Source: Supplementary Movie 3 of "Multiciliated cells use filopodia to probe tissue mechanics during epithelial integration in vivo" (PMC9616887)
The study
The authors film living Xenopus laevis embryos (early neurula, about stage 13) while multiciliated cell (MCC) precursors move up from below and insert into the superficial epithelium, a sheet of goblet cells. They study how an incoming cell and the overlying sheet interact, particularly at the vertices where several goblet cells meet.

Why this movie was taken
To view an MCC and the overlying vertices together in three dimensions. No perturbation is described. Green is LifeAct-RFP, an F-actin marker expressed in MCCs from the α-tubulin promoter. Magenta is LSR-3xGFP in the goblet cells; LSR is a protein of epithelial vertices that extends basolaterally as a string-like structure. Single panel: a tilted 3D rendering of confocal stacks in merged colours. The printed clock runs from 0 to 52 min. No scale bar is seen in the frames supplied, and the exact frame interval is not stated for this movie.

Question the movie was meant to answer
How do the MCC's F-actin and the LSR-marked vertices look and change over time, and how are they arranged relative to each other?

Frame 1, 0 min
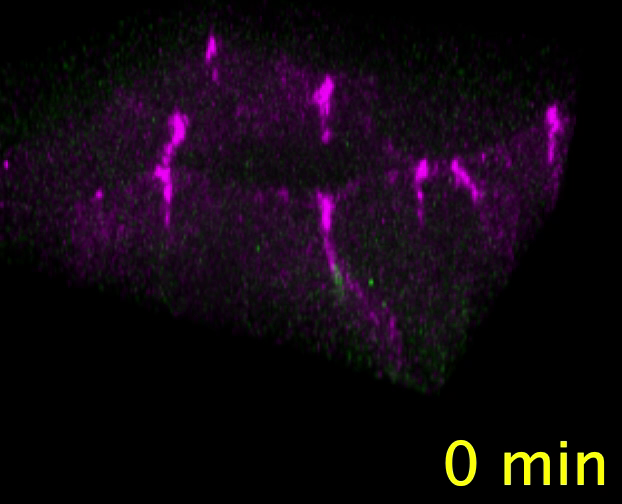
The outer skin of the early *Xenopus* neurula is a sheet of goblet cells, and multiciliated cell (MCC) precursors born beneath it must squeeze up between them without opening the barrier. The likely entry sites are vertices, where three or more goblet cells meet and LSR helps build the tricellular junction. In other work, MCC precursors extend actin-rich protrusions during this climb, probe the overlying junctions and later expand an apical surface. Here LifeAct reports F-actin in the MCC alone and LSR-3xGFP marks the goblet cell vertices, so the movie can show whether the climbing cell engages a particular vertex.

At the start, each vertex carries LSR as a string, with a dense, presumably apical head thinning into a tail that runs basally along the goblet cell contacts. Most strings are short, but one runs far deeper than its neighbours, bending as it descends. The only distinct MCC signal is a small, faint F-actin patch against this string, well below its head. The MCC has therefore probably reached the vertex's basolateral extension with a protrusion while still beneath the surface. Whether it is pulling on the string, climbing it or merely lying beside it cannot be told from one frame, nor whether the string was long before contact.

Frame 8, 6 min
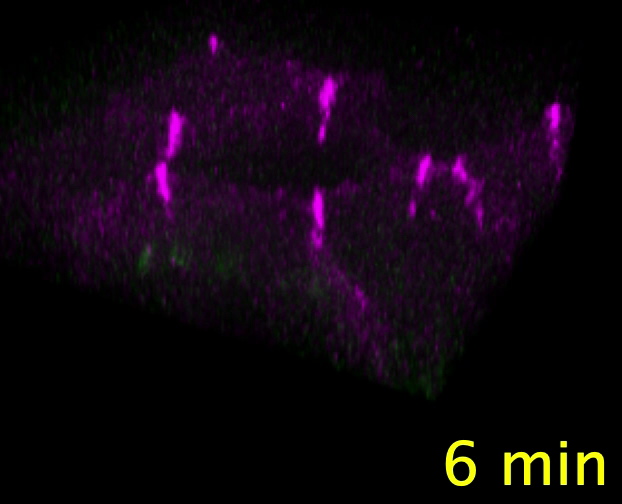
The MCC is probably still probing from beneath the sheet rather than committing to one vertex. Its first F-actin patch, beside the long LSR string, fades within about 4 min to little more than haze. Meanwhile faint F-actin appears deep below the paired vertices at the other end of the same goblet cell border, and by 6 min it has resolved into two or three small patches spread back toward the long string. Such turnover within minutes fits actin protrusions being built and dismantled. Whether one cell makes all the patches is unclear, because the cell body is not visible.

The long string keeps its dense head, but its tail becomes fainter and patchier once the F-actin leaves. LSR there may be less concentrated or under less tension, although dimming with depth could contribute. The other strings shift only slightly, and no F-actin reaches an LSR head. The early contact therefore looks transient, not a settled attachment.

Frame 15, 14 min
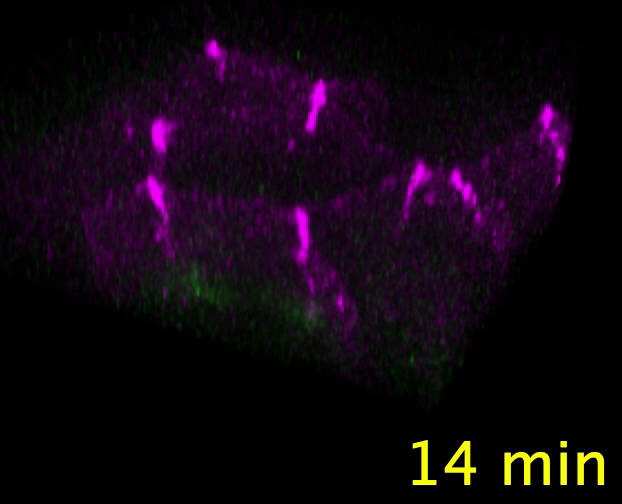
The MCC now engages the same vertex again, so the early contact was one of several rather than a passing touch. By 8 min F-actin has returned at the lower end of the long LSR string, and by 10 min it is a narrow streak in line with a straight, thin LSR tail. That alignment fits a protrusion gripping or pulling the vertex's basolateral extension, though alignment alone does not prove force. By 12 min the streak has faded and the tail is diffuse again, which suggests a grip lasting only a few minutes.

F-actin also flickers below the paired vertices, and by 14 min a faint band joins this site to the long string. Both patches therefore probably belong to one cell, spread under the shared goblet cell border and probing both ends. As the band forms, the lower paired vertex shows a longer, faint LSR tail pointing toward it, perhaps a second contact. F-actin still stays well below every LSR head, so the MCC has not reached the apical junctions.

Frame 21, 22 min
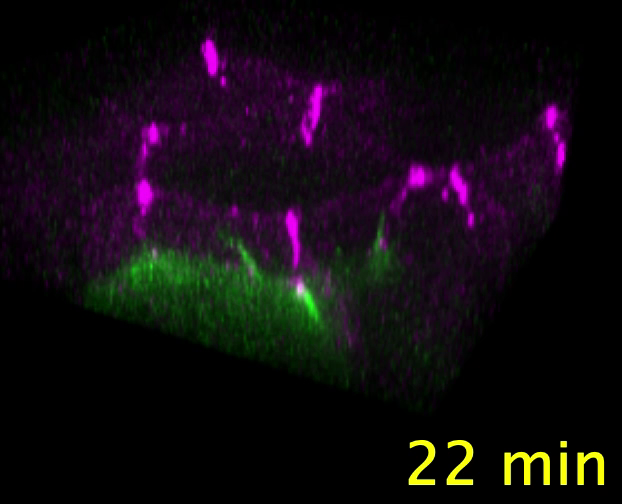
The MCC has risen into view as a broad, F-actin-rich cell beneath the goblet cell border, and it now engages the long-string vertex much more strongly. The rise begins before it is obvious: by 18 min the deep F-actin haze spanning both ends of the border is about twice as strong above background as at 14 min. By 20 min LifeAct fills a dome spanning the paired vertices and the long string, supporting the idea that one cell made both earlier patches. This last jump is abrupt, so a shift in imaging depth may exaggerate it.

At 20 min a spot of overlapping F-actin and LSR forms at the lower end of the string, nearer its head than the earlier contacts. By 22 min a dense actin streak runs down from this spot, while the LSR above is straight and narrow. This fits an actin bundle pulling on the vertex, although tension is not measured.

By 22 min thin protrusions also rise between the vertices and, from a separate patch, toward a neighbouring vertex. That patch may be a second MCC or another arm of this one. Probing therefore continues, still below the LSR heads.

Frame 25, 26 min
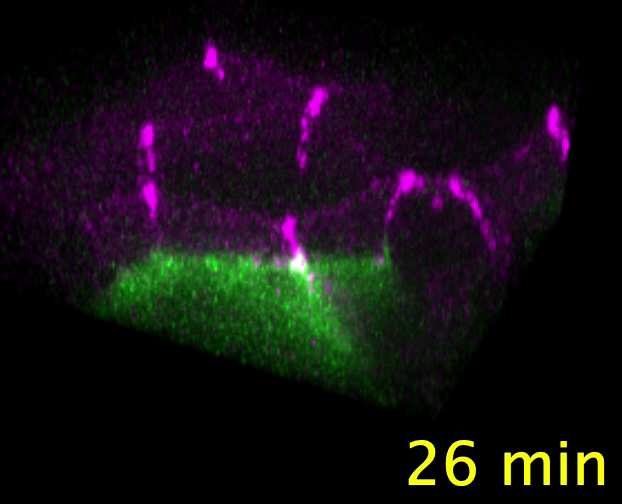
The MCC is now rising along the long LSR string while keeping hold of it, so this contact has outlasted the earlier brief grips. The spot where F-actin and LSR overlap grows brighter and moves up, shortening its distance from the LSR head by about a third. The head itself shifts only slightly, so the cell is mostly climbing toward the vertex rather than dragging it down. The dense streak below the spot disperses by 24 min, and LSR beads remain along an actin ridge there, perhaps string carried on the MCC's flank.

The MCC's domed top flattens into a broad front. Probing moves rather than stops: the free protrusion between the vertices is gone by 24 min, but a spiky F-actin patch then stands on the cell's outer flank, beyond the paired vertices, and is itself gone by 26 min. By 26 min the separate patch has joined this front, favouring an arm of the same cell. Its thin tip meets a lengthened LSR tail from the neighbouring vertex, probably a second attachment. Pulling could lengthen that tail, but another tail nearby also lengthens without visible F-actin at its end, so tail length alone is weak evidence of force.

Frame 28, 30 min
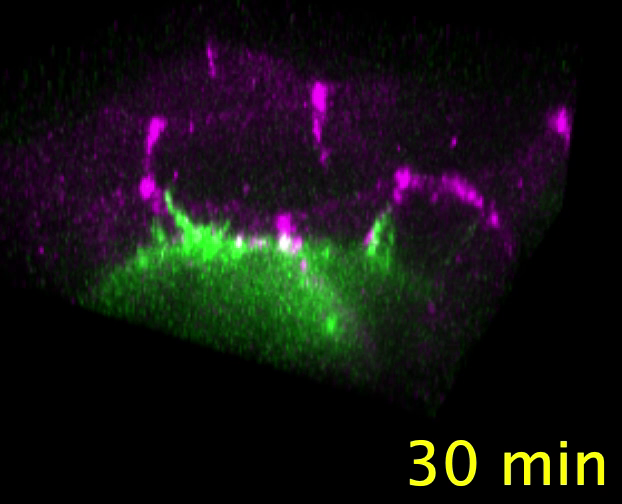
The MCC keeps climbing the long LSR string while probing other vertices much more actively, so a firm hold on one vertex has not ended its search. The overlap of F-actin and LSR lies almost directly beneath the string's head by 30 min. The head barely moves while the cell's front rises, which again favours climbing over dragging the vertex down.

Between 28 and 30 min, the MCC builds a dense, spiky F-actin patch and sends a long, bent finger up beside the lower paired LSR head. Actin has not come this near to a head at that end before, but the two do not clearly overlap. On the opposite side, small protrusions grow into taller fingers along the neighbouring vertex's tail, strengthening the case for a second attachment.

A second overlap spot appears on the MCC's front by 28 min, and LSR beads then lie between it and the main spot. LSR may be redistributing along new MCC–goblet cell contacts, or string fragments may be carried on the MCC's surface.

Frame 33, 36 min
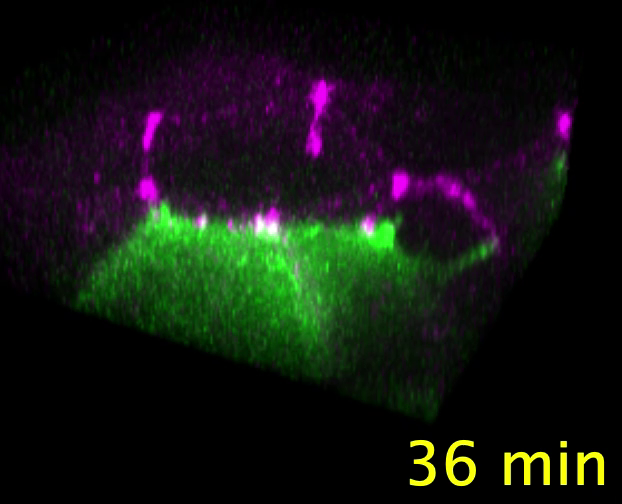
The MCC has climbed to the head of the long LSR string and is replacing free probing with broad contact beneath the goblet cells. The overlap of F-actin and LSR now reaches that head, which has not been drawn down, so climbing again accounts for most of the approach. The head does shift sideways, about 1 µm toward the paired vertices, so the shared goblet cell border is shortening. By 34 min the LSR there has widened into two adjoining spots, perhaps because the vertex is being remodelled, but no apical opening is visible.

At 32 min the finger near the lower paired vertex has become a curled loop meeting a lengthened LSR tail, while a long, straight finger rises almost to the neighbouring head. By 34 min both are gone, leaving F-actin just below the paired head and a compact patch of F-actin and LSR on the opposite side. This fits fingers that attach and shorten, although simple disassembly is possible. By 36 min the front is nearly flat between these sites, and a new actin arm meets the far end of an arched LSR strand. F-actin also brightens to a tip beneath a distant vertex at the edge of the field, probably in a second MCC. The arm could therefore belong to either cell, although it points back toward this one's front.

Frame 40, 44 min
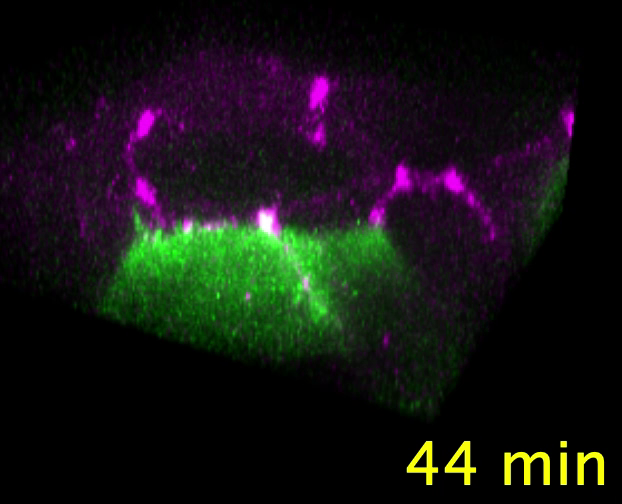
The MCC is settling from searching into holding: its free protrusions disappear while three vertex contacts persist. The actin arm touching the arched LSR strand is gone by 38 min, yet the strand keeps its arch and nearly its full length. That arch therefore probably does not depend on continued pulling by the MCC.

At the main vertex, the two LSR spots gather into one dense cluster by 40 min. F-actin overlaps part of this cluster at first and most of it by 44 min, which fits the MCC concentrating its grip there. On one side, the compact actin patch disperses and the MCC's front rises to a corner beneath the neighbouring LSR tail. On the other, a small actin spike and the front meet the tail of the lower paired vertex.

The actin ridge with LSR beads persists below the main vertex, perhaps because the MCC straddles the string, although a border between two MCCs is possible. No F-actin ring or apical opening is visible.

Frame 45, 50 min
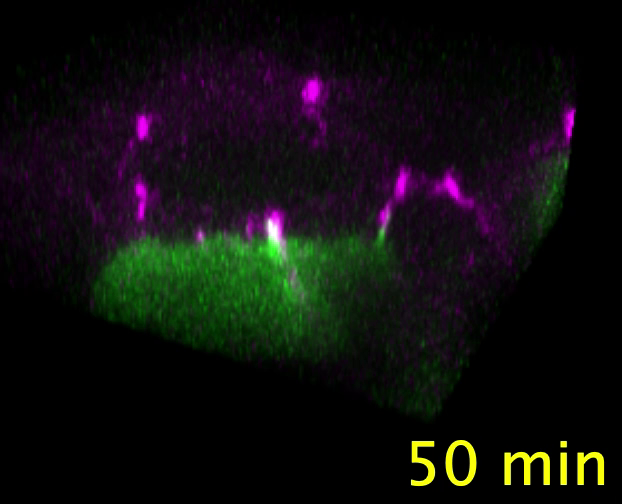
The MCC loosens its side contacts while its grip on the main vertex persists. At 46 min its front still meets the LSR tails on both sides. By 50 min the front has sunk slightly and rounded off beneath the lower paired vertex, leaving a gap below that vertex's shortened tail, so that contact is lost for the moment.

On the opposite side, the broad corner shrinks to a thin F-actin streak. The streak still overlaps the neighbouring LSR tail, which fits a tether left as the front withdraws rather than full release. At the main vertex, F-actin and LSR still overlap strongly, forming a narrow peak that stands above the lowered front, as expected if the MCC is anchored there and its cortex is relaxing elsewhere.

The change is abrupt, and F-actin and several distant LSR tails dim together, so a focus or depth shift may exaggerate the retreat. No apical opening is visible.

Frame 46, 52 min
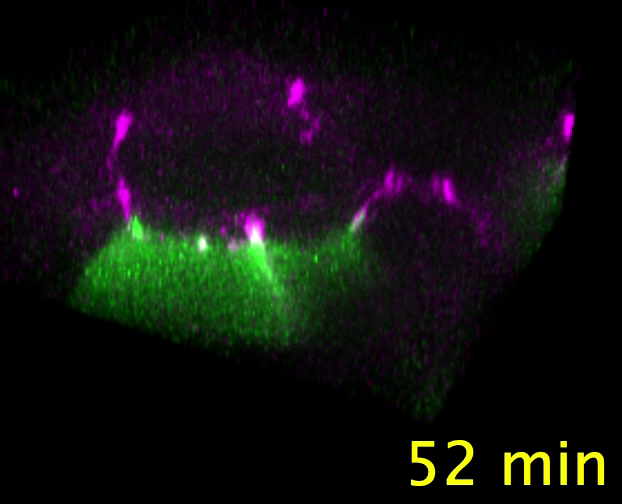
The MCC holds three vertices again by the end of the movie, so the contact lost beneath the lower paired vertex is regained within one imaging step and the grip on side vertices is dynamic. An F-actin spike rises beneath that vertex and meets its lengthened LSR tail. On the opposite side, the thin tether thickens into a corner whose tip overlaps the neighbouring vertex's slanting, stretched-looking tail. Between these holds the front dips, like a sheet hung from its attachment points, which fits a cortex under tension, though force is not measured.

At the main vertex, the LSR head now stands clear above the overlap, and a thicker actin bundle runs down from it, resembling the streak at 22 min. The small LSR spot on the front between vertices gains strong F-actin, perhaps a fragment held at a new adhesion. No apical opening is visible, so the movie ends with the MCC attached but not visibly inserted.

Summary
Goblet cells seal the embryo's skin at vertices, where LSR runs basally as strings. The MCC below uses F-actin to engage these strings and climb toward the surface. From 0 to 14 min, small F-actin patches came and went deep beneath two vertices, including the one with the longest string, which fits brief probing. Deep F-actin strengthened by 18 min, and by 20–22 min a broad F-actin-rich dome appeared and an overlap of F-actin and LSR formed on that string. From 24 to 36 min this overlap rose to the string's head while fingers reached other vertices and then disappeared, probably by shortening or disassembly. By 44 min most free fingers were gone and the front met three vertices. At 50 min one side contact was lost and the other thinned to a streak; both were strong again at 52 min, although a focus shift may exaggerate this. Engagement is therefore dynamic, with one dominant hold. Pulling is plausible but unmeasured, and no apical opening was visible. The images at 2, 16, 42 and 48 min repeat earlier ones, so the printed clock overstates some intervals.

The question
The movie answers the question partly. The arrangement is clear: MCC F-actin lies beneath the goblet cell vertices and overlaps LSR at selected ones. Overlap is absent or faint at 0 and 14 min, sits just below the main LSR head at 30 min, covers much of that LSR cluster at 44 min, and tops an actin bundle at 52 min. Supplementary Movie 13 shows the same cell from the side with a scale bar: the overlap rises from about 5.7 to 2.2 µm below the tops of the LSR strings, while the main head stays level with its neighbours. That supports climbing over dragging the vertex down. F-actin changes from patches to fingers to a broad front with peaks at vertices. LSR changes from a long string to a compact cluster at the main vertex, while neighbouring tails lengthen, bend or bead. Whether actin causes these changes, whether force is transmitted, and whether this leads to insertion remain unresolved.

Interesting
1. The main vertex shifts sideways among its neighbours. In the side view its distance to the lower paired vertex falls from about 13 to 10 µm, while that to the opposite neighbour grows from about 6 to 8 µm. Two viewing angles agree, so projection alone is unlikely. MCCs are reported to probe and remodel overlying junctions into high-order vertices, where they anchor (PMC12274442), and shortening of this border would fit. But much of the shift precedes the strong hold at 20 min, so the goblet cells may be rearranging on their own. Confidence is moderate for the shift, low for its cause; laser-cutting the actin bundle and tracking vertices in 3D would test this.

2. LSR arches over an unlabelled dome beside the MCC, clearly from 24 min onward. Another intercalating cell, perhaps an ionocyte or an MCC lacking LifeAct, may push there, or the dome may be a goblet cell's own body. F-actin at the far edge of the field, bright from 36 min, is probably a second MCC and could have sent the arm that met this arch. Confidence is low; a membrane label and cell-type markers would test it.

3. LSR beads persist on the actin ridge and front, and one between vertices gains F-actin by 52 min. They could be torn string fragments or new adhesions. A border between two MCCs is less likely, because the side view shows one continuous dome beneath the main vertex, though unequal LifeAct brightness at 44 min keeps it possible. Confidence is moderate for the beads, low for their meaning; mosaic membrane labels and photoconverted LSR would help.

